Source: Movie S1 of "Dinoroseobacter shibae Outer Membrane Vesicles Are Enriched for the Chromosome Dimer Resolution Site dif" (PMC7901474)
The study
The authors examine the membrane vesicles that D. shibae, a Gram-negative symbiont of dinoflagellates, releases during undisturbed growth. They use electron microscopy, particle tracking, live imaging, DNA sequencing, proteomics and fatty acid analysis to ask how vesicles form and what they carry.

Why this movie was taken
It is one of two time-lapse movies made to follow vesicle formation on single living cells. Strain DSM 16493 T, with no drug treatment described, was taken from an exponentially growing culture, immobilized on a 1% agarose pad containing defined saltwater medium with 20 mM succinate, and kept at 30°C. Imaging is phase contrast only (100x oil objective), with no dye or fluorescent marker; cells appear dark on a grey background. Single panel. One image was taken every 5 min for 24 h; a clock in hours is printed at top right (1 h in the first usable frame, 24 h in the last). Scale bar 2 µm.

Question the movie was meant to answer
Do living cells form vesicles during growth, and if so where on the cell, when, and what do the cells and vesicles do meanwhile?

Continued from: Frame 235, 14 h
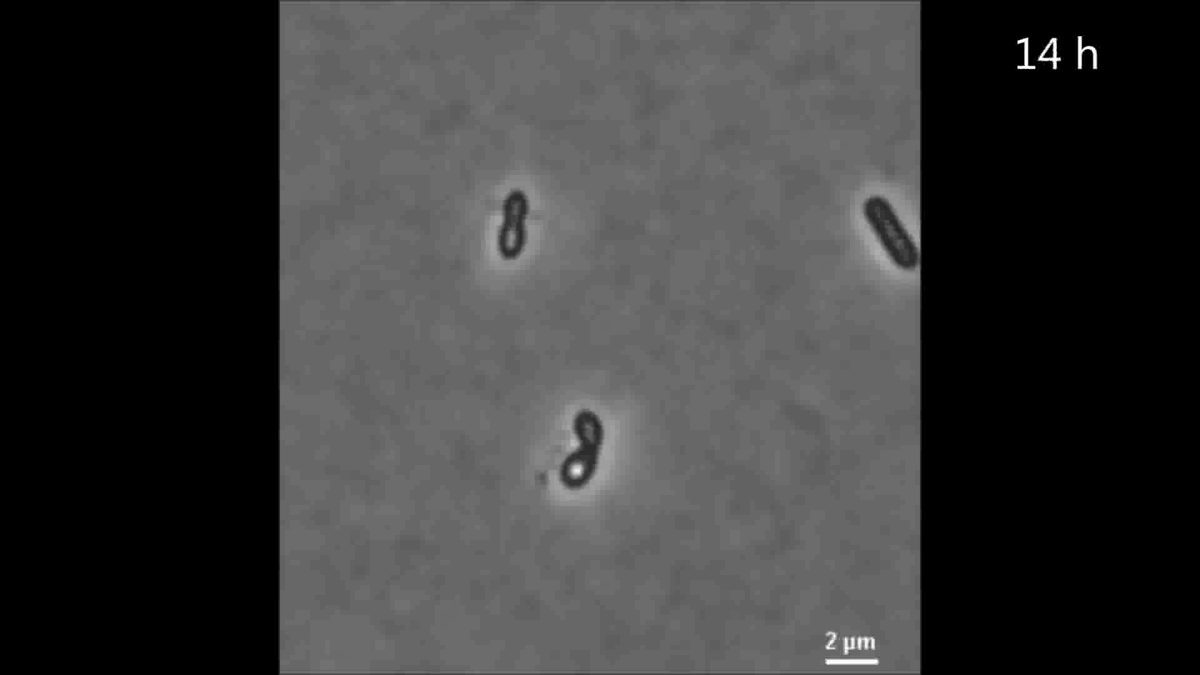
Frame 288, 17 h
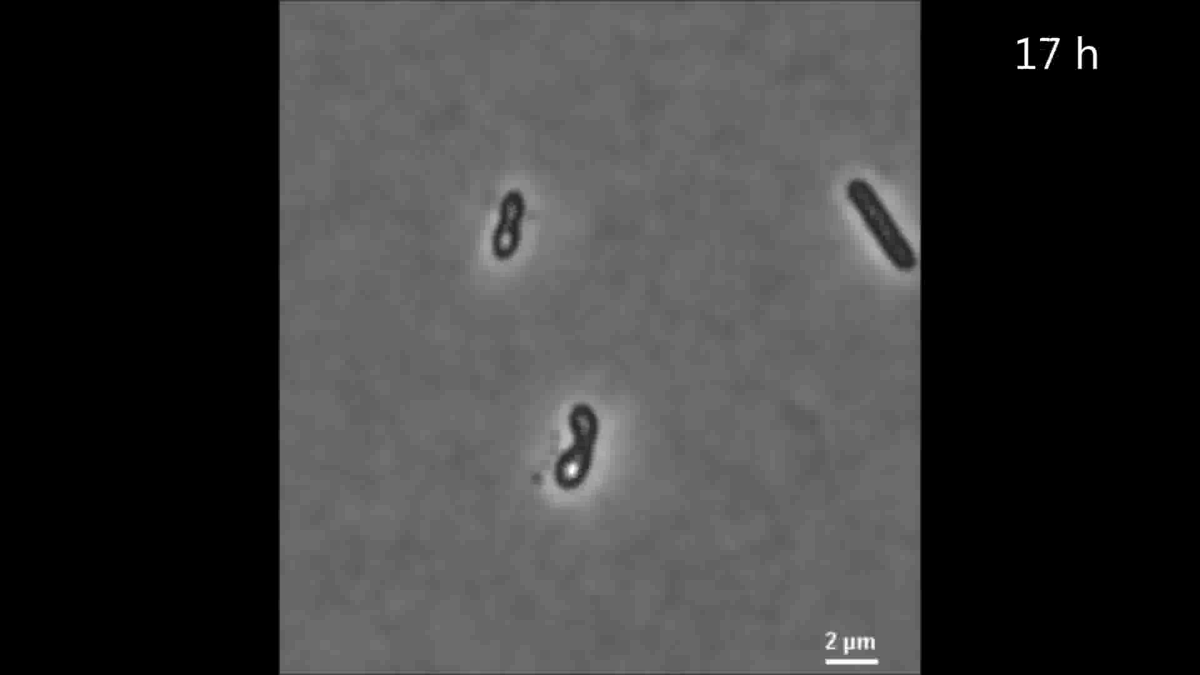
The cut-off founder, with essentially its whole length now in the field, is becoming a filament: it keeps building envelope along its length but still does not divide. It lengthens steadily from about 3.1 to 4.1 µm, about 0.3 µm per hour, and slims from about 0.95 to 0.87 µm, so part of the lengthening comes from thinning rather than added volume. With no waist at this length, septum assembly is probably delayed or blocked, although DNA replication and segregation cannot be seen.

The lower pair grows somewhat faster than before, from about 3.0 to 3.25 µm, and its waist gets no deeper. New wall near the junction could do this, though relaxation of the bend may contribute to the length. The bright daughter lengthens while its pale area narrows, which argues against progressive lysis.

Its specks and the more distant dark speck stay in place, with no clear new release, as expected for material trapped in agarose. The upper pair remains unchanged in length and joined; faint flank specks persist. The filament's flanks stay free of resolvable vesicles, so elongation still does not visibly produce them.

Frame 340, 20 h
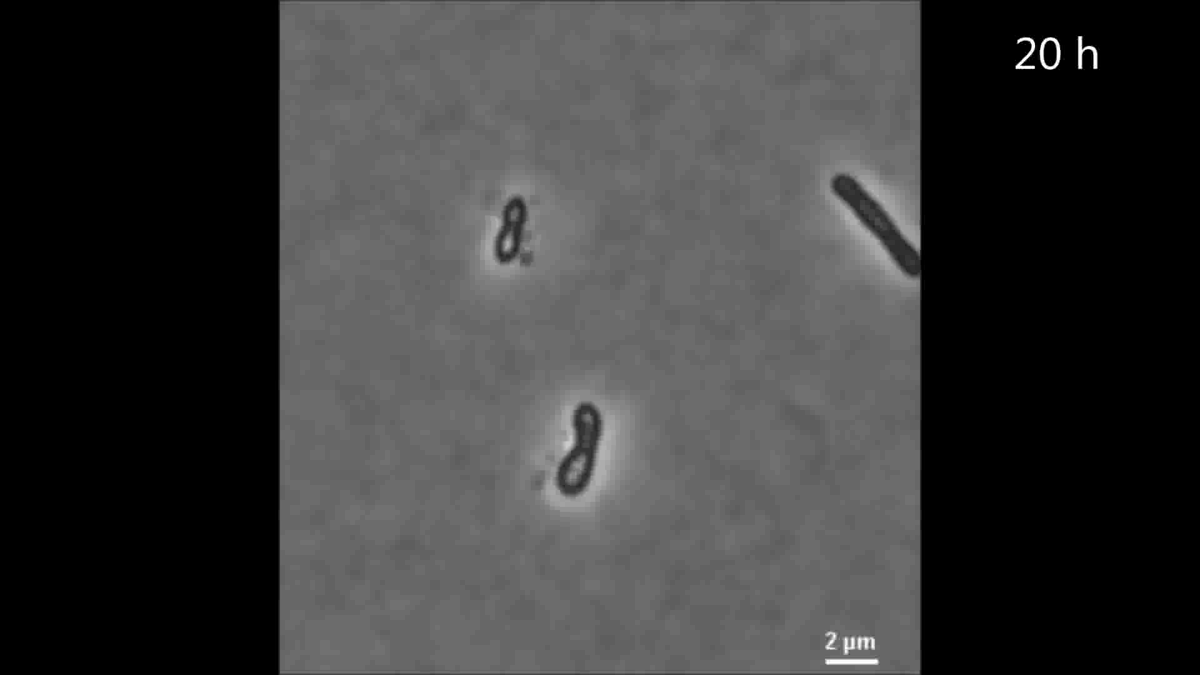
The upper pair, still joined at its waist, suddenly expels material: at about 19 h, within a few minutes, a dark body joined to the cell appears on the lower daughter's flank below the waist. It soon rounds up to about 0.4 µm and settles nearer that daughter's pole. The pair shortens at the same moment, from about 2.7 to 2.6 µm, and its outlined area falls by about 4% at once and 8 to 9% within the hour, while the lower cell keeps growing. A linked loss of volume strengthens the case for release from this constricted cell rather than drifting debris. The body could be a large vesicle, a cluster or leaked cytoplasm. The cell's interior also pales, so some loss of contents is likely, though its outline stays closed. Fainter specks flank the upper daughter, one of them new.

The lower pair extends by roughly 0.3 µm, so its regrowth is real and not just relaxation of the bend. Its bright daughter enlarges while the bright spot dims, mostly by 19 h, consistent with recovering cytoplasm or use of a storage granule. Its old specks fade or disperse.

The filament gains at least 0.8 µm before meeting the field edge, turning slightly. Its width becomes a little uneven, but no dip is deep enough to call a waist, and no vesicle is resolvable.

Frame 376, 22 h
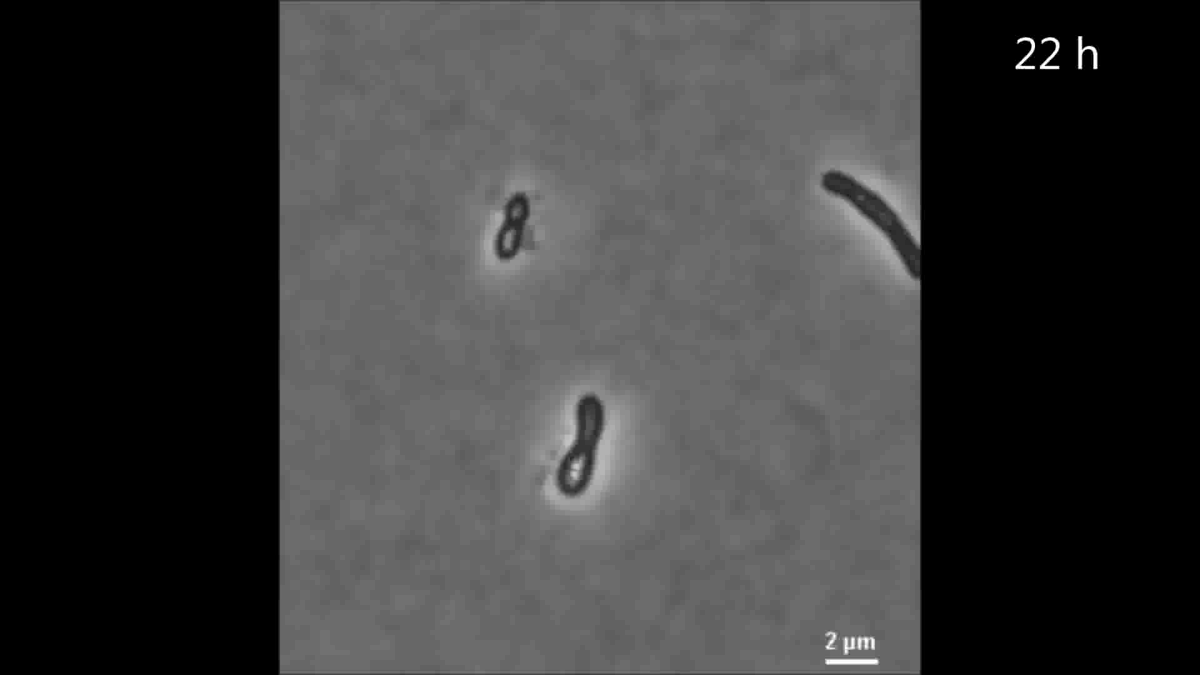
The filament keeps elongating without dividing, and it now bends. Its visible part gains at least 0.5 µm while, mostly from about 21 h, the straight rod curves into a smooth arc as its free pole swings outward. Continued envelope synthesis against agarose friction or a restrained far end would buckle a long cell this way; unequal wall growth on its two sides could also contribute. No clear waist or resolvable vesicle appears.

The lower pair also grows, by about 0.3 µm, chiefly in the upper daughter, which becomes more evenly dark. Its sister's bright spot intensifies again, so the earlier dimming was not lasting evidence of recovering cytoplasm or granule use. The daughters remain joined.

Beside the upper pair, the dark body disappears early, in a single step, leaving a fainter patch against the flank nearer the waist. It may have burst, dispersed, moved or left focus, so this is not evidence of fresh release. The pair neither lengthens clearly nor separates. Its outline remains closed and its interior darkens again, which argues against continuing loss of contents after the release.

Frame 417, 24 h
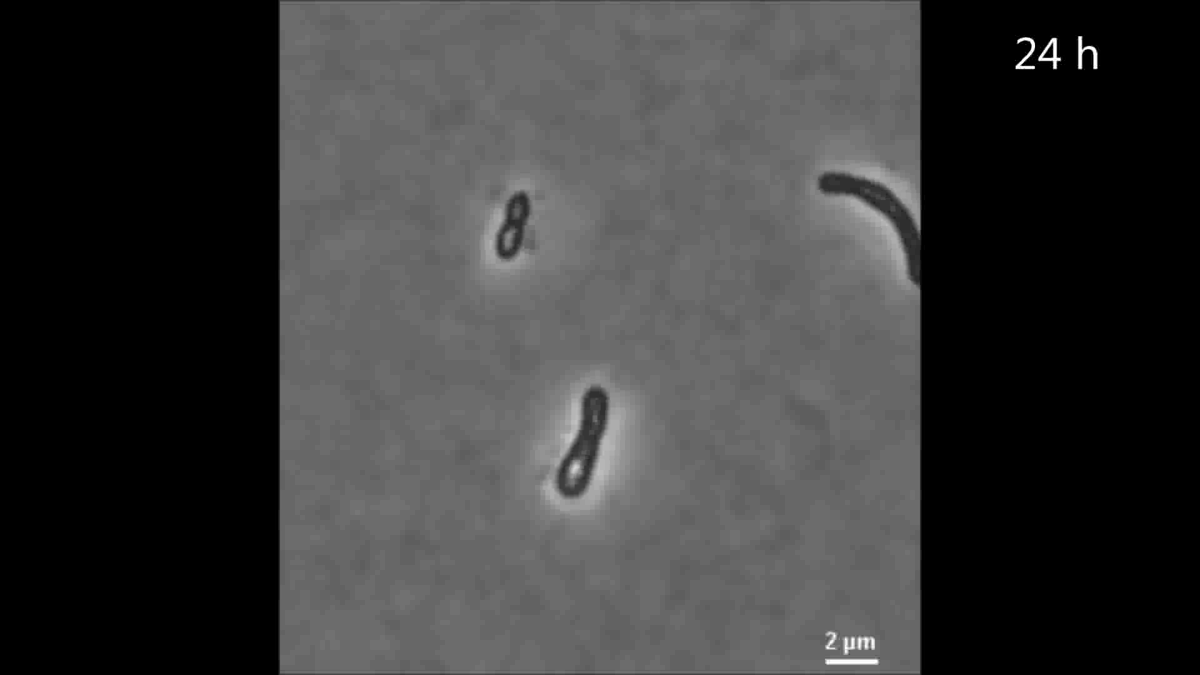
The filament and the lower constricted cell keep building envelope without separating daughters, so elongation continues while division lags or fails. The filament's visible arc gains about 0.7 µm, and the cell is now clearly slimmer than when it was short. It tightens steadily as its middle bows outward, as expected if growth pushes against a restrained end. It still shows no clear waist or attached vesicle.

The lower pair lengthens by about 0.4 µm, mainly by advancing its upper end, while its waist becomes shallower relative to the halves and the lower half's bright area shrinks. Wall synthesis near the junction could be widening an incomplete septum. I therefore called the halves daughters too early; they may still share cytoplasm.

The upper pair stays the same length, with faint specks beside it but no clear new release. Over 24 h, resolvable candidate vesicles appear only beside constricted cells that have not visibly burst. This fits release during stalled division, but three lineages and unlabelled specks cannot establish the mechanism.

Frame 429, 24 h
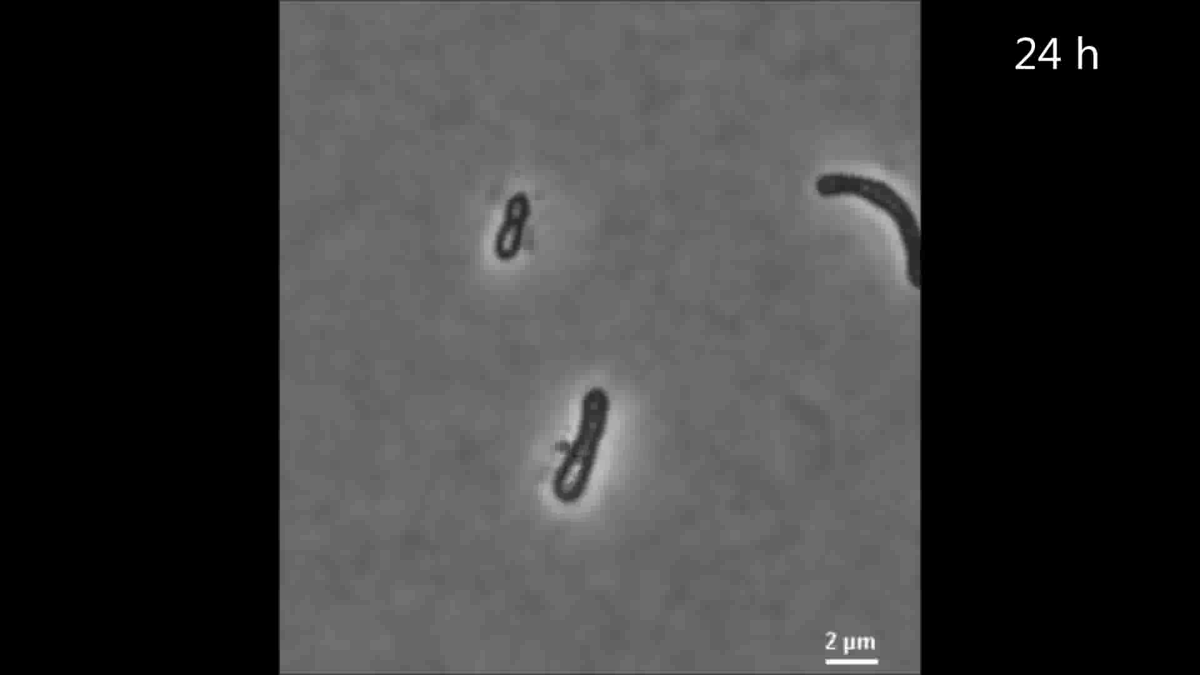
In the very last image the lower constricted cell abruptly pushes out a bleb or releases a large vesicle. A dark, hooked or ring-like body, roughly 0.5 µm across, appears against its concave flank beside the shallow waist, where only a slight bulge is visible a few minutes earlier. Specks first appeared on this side at about 9 h, so this spot may be a lasting weak point where wall remodelling leaves the envelope loosely held.

Such sudden emergence suggests pressure-driven bulging rather than slow envelope growth, much like the sudden release from the upper pair at about 19 h. Unlike that cell, this one does not measurably shorten. The body's darkness suggests dense contents, perhaps cytoplasm enclosed by both membranes, although its edges alone could give contrast. It still touches the cell, so pinching off is not shown, and leakage through a small wall breach remains possible. The cell keeps its dark, closed outline, which argues against explosive lysis so far, but a single image cannot show whether the body lasts or the cell survives. Until then the cell had still been lengthening, to about 4.5 µm.

The filament and upper pair barely change, and neither shows a new bleb.

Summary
*Dinoroseobacter shibae* must expand two membranes and the wall between them to grow, then pull all three inward and cut the wall to divide. On agarose, growth and division come apart: none of the three founders visibly separates daughters in 24 h. All three grow from the start at similar relative rates, doubling in area in roughly 9 to 10 h, with no visible lag. The upper cell constricts by 4 h, stops growing at about 2.5 µm by 5 h and stays joined. The lower cell constricts from about 5 h, bends, slows sharply at about 8 h, then gradually speeds up after 14 h, reaching roughly 4.5 µm as its waist becomes shallower. The smallest founder first widens, then elongates into a slimmer filament with no clear waist, its visible part about 6.5 µm long, and curves from about 21 h, probably because its growth is restrained. Specks, probably vesicles or clusters, collect beside the lower cell from about 9 h and the upper from about 12 h. At about 19 h the upper cell abruptly expels a dark body and shrinks, and in the very last image a larger body appears against the lower cell's flank.

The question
The movie answers partly. Cells that keep closed outlines probably release vesicles, since specks appear beside both constricted cells (11 and 20 h frames) and a roughly 0.5 µm body appears beside the lower cell's waist (final frame only). The best evidence of release is at 19 h: the body appears within minutes on the upper cell's flank below the waist, and the cell loses about 4% of its area at once and 8 to 9% within the hour. Release near the division site fits best, but some specks are first seen beside a daughter half, and pinching off was never caught. The lower cell later lengthens, so it stays active; the upper does not lengthen, so its viability is unknown. The specks persist, fade or shift. Without labels, leaked cytoplasm or debris remains possible, and ordinary small vesicles would be invisible, so the clean filament is not proof of no release.

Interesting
1. The smallest founder filaments without drug treatment. The pad does not forbid division: in the companion movie a founder of similar size divides by about 9 h, although other cells there also elongate greatly and one constricted pair stalls. Division may be blocked in some cells by DNA damage, prophage activity or pad stress, or the filament may be an extreme of this species' natural size variation, which depends on quorum sensing and the CtrA pathway [PMC4046655]. The filament is certain, the cause unknown. Labelled FtsZ, a DNA stain and an SOS reporter, compared with microfluidic culture, would test this.

2. Both constricted cells slow or stop growing once the waist is deep, and only the lower resumes, with its waist becoming shallower as its upper half lengthens most. An incomplete septum may be abandoned and the junction widened by new wall. I am confident of the growth break, moderately confident of the shape change, less so of the mechanism. Fluorescent D-amino acids would map wall synthesis, and photobleaching of cytoplasmic GFP would show whether the halves still share cytoplasm.

3. Large bodies appear suddenly, within one imaging step, beside both constricted cells, and the upper cell shrinks as it does so. This suggests pressure-driven escape at a weak point in the envelope near the division site rather than slow blebbing. Two events, one seen in a single frame, give low confidence. Outer-membrane dye, cytoplasmic GFP and propidium iodide, imaged every few seconds in many cells, would separate outer-membrane blebbing from leakage or lysis.

